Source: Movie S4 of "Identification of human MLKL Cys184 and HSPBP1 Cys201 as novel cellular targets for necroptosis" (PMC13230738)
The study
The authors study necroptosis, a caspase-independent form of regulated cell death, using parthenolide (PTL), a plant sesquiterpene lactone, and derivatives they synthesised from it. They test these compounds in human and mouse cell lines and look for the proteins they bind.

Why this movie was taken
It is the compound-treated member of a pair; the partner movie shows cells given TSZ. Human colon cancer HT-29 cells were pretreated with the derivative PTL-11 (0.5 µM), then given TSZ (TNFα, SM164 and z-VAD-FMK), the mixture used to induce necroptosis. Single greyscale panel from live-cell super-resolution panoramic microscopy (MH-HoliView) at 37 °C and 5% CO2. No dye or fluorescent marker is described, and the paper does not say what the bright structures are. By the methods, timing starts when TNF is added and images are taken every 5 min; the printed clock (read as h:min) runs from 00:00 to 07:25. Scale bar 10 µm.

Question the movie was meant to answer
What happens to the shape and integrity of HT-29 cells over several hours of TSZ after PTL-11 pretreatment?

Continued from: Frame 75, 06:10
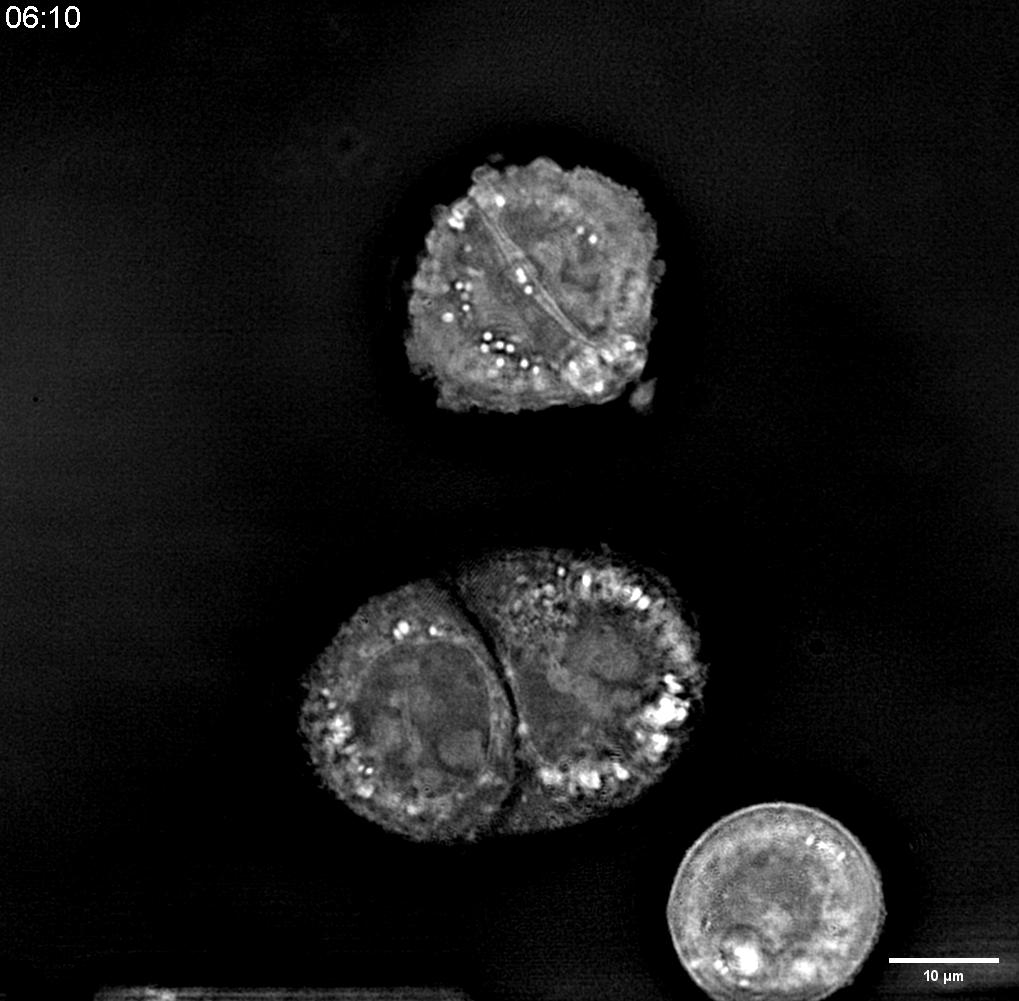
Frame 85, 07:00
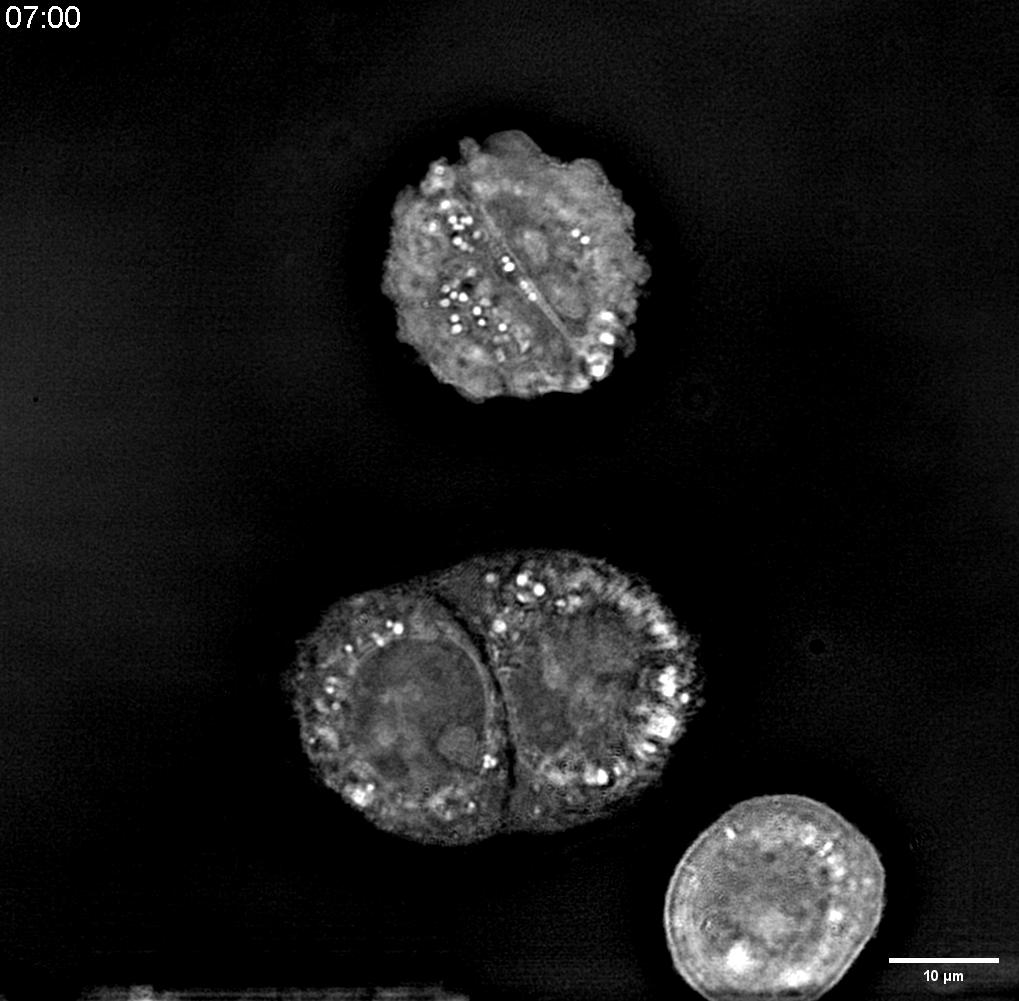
The daughter HT-29 cells are still blebbing but not rupturing, so the control suggested at 06:10 now looks premature. The pair loses its corners and rounds up by about 06:25, as if adhesions let go or cortical tension rose. A broad lobe swells from the lower daughter at 06:45 and is withdrawn within five minutes, yet scalloped blebs surround both cells by 07:00. Such cycles need a contractile cortex and a largely sealed membrane; sublytic MLKL damage with repair or unusually high contractility could drive them. Small bodies appear beside the pair and vanish, which may be shedding or out-of-plane blebs.

Both daughters stay dense, and the pair's total area barely changes. The upper nucleus shows compact nucleoli, and the droplet-bearing strip between the two nuclei persists while the pair turns and shifts; no clear cleft returns, so a single cell with two nuclei remains possible.

In the central pair, the right partner's cytoplasm fills more of the upper notch. The lower cell turns slightly angular by 07:00, with its rim intact. In the TSZ-only partner movie, every cell in view has emptied by 06:35, so survival here at seven hours fits protection, though only one small field of each is compared.

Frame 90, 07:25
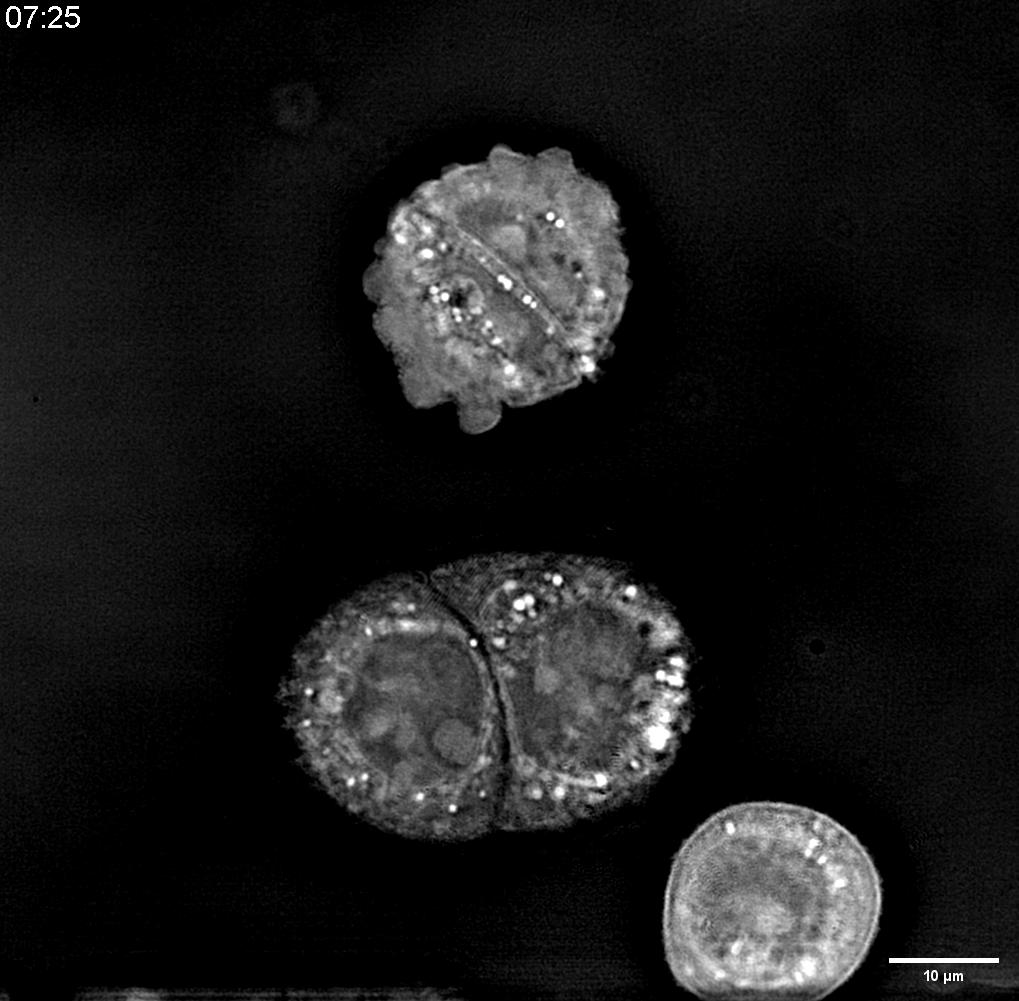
The daughter HT-29 cells reach the end of the movie still blebbing and unruptured, with the activity now strongest in the lower one. Its far side pushes out a broad, organelle-poor lobe from about 07:15, and by 07:25 smooth round blebs bud from it. Cytoplasm is probably flowing where the membrane has lifted from the cortex, while droplets stay behind near the nucleus. The lobe is no paler than the daughters' organelle-poor cytoplasm before blebbing began, so fluid-driven swelling is not evident. Its fate is unknown: in the TSZ-only partner, one cell pushes out similar smooth lobes, balloons within about 20 minutes and empties by 45. A vacuole also grows among the lower daughter's droplets, clearest at 07:20, possibly a swollen endosome. Both nuclei remain readable beside the droplet-bearing strip, arguing against nuclear breakdown.

The central pair stay joined, with sharper nucleoli that probably reflect the section. The lower cell rounds off its corners, so its angularity was transient, and its rim holds.

At 07:25 every cell keeps its contents, whereas the TSZ-only field has emptied completely. This fits PTL-11 delaying or limiting necroptosis. Without an MLKL readout, the daughters' blebbing could still be sublytic damage, a consequence of failed division or an unrelated stress.

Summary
TNFα, SM164 and z-VAD push HT-29 cells toward RIPK1-RIPK3-MLKL signalling, which in other work ends with a swollen, leaking cell. None of the cells in this field reached that end by 07:25. The lower cell was already blebbing when TNF went in, but its surface calmed by 01:20 and its rim stayed closed. The central pair kept their contact, nuclei and droplets throughout. The upper cell rounded, divided between 01:20 and 01:30, and withdrew its polar blebs by 01:40. Its daughters rejoined by 02:20, built a broad, straight contact by 03:00 and re-formed nuclei, most clearly in the upper daughter from 03:40. Their cleft faded after 04:55 and was no longer visible by 05:05, leaving two nuclei facing each other across a thin droplet-bearing strip, so the daughters may have merged. From 05:20 the pair blebbed over its whole surface. The blebs eased by 05:35, persisted through 06:05 and strengthened again by 07:00, still active at the end. Such turnover suggests a working actomyosin cortex and a largely sealed membrane. MLKL was not observed, so sublytic damage remains a guess.

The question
After PTL-11 pretreatment, all the cells keep their contents for 7 h 25 min of TSZ; none shows lytic ballooning, sustained loss of cytoplasmic density or visible rupture. The central pair and lower cell remain closed (00:00 and 07:25), and one cell divides (01:20 to 01:30). The two daughters are the exception: they lose their visible boundary by 05:05, bleb from 05:20 and end with large blebs, intact but with an unknown fate.

In the TSZ-only partner movie, neighbours pull apart from about 01:00, cells begin to empty at 01:35 and every cell in view has emptied by 06:35. Against that, the movie supports protection from lysis over this period. It does not show that the cells keep an unchanged shape, because the daughters clearly do not. The comparison is one small field of each, with no permeability dye. Focus changes also limit size comparisons, and small membrane pores could go unseen.

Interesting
1. The daughters' dark cleft disappears 10 to 15 minutes before they bleb, while the central pair's cleft stays sharp. A bridge that was never cut could have let the daughters merge into one cell with two nuclei, which would also explain why they bleb together. A tilted or tightly sealed contact is the alternative. Confidence is high for the loss of the visible cleft and low to moderate for merging, with one division. A membrane label, a midbody marker and three-dimensional imaging of many divisions, with and without PTL-11 and TSZ, would test this.

2. The daughters' blebs advance and retract for two hours without lysis. In the TSZ-only partner, one cell with smooth lobes went on to balloon and empty within about 45 minutes. The longer cycling here could be MLKL damage held in check by ESCRT-III, or contractility unrelated to MLKL. I am confident of the cycling, not its cause. MLKL knockout, a ROCK inhibitor and a CHMP4B reporter would separate these.

3. The right central nucleus keeps a thin line running to an elongated nucleolus across much of the movie, and the left shows a similar fold at 03:15. These are probably nuclear envelope folds anchoring nucleoli, with moderate confidence. Lamin and fibrillarin imaging in three dimensions, with and without treatment, would test this.

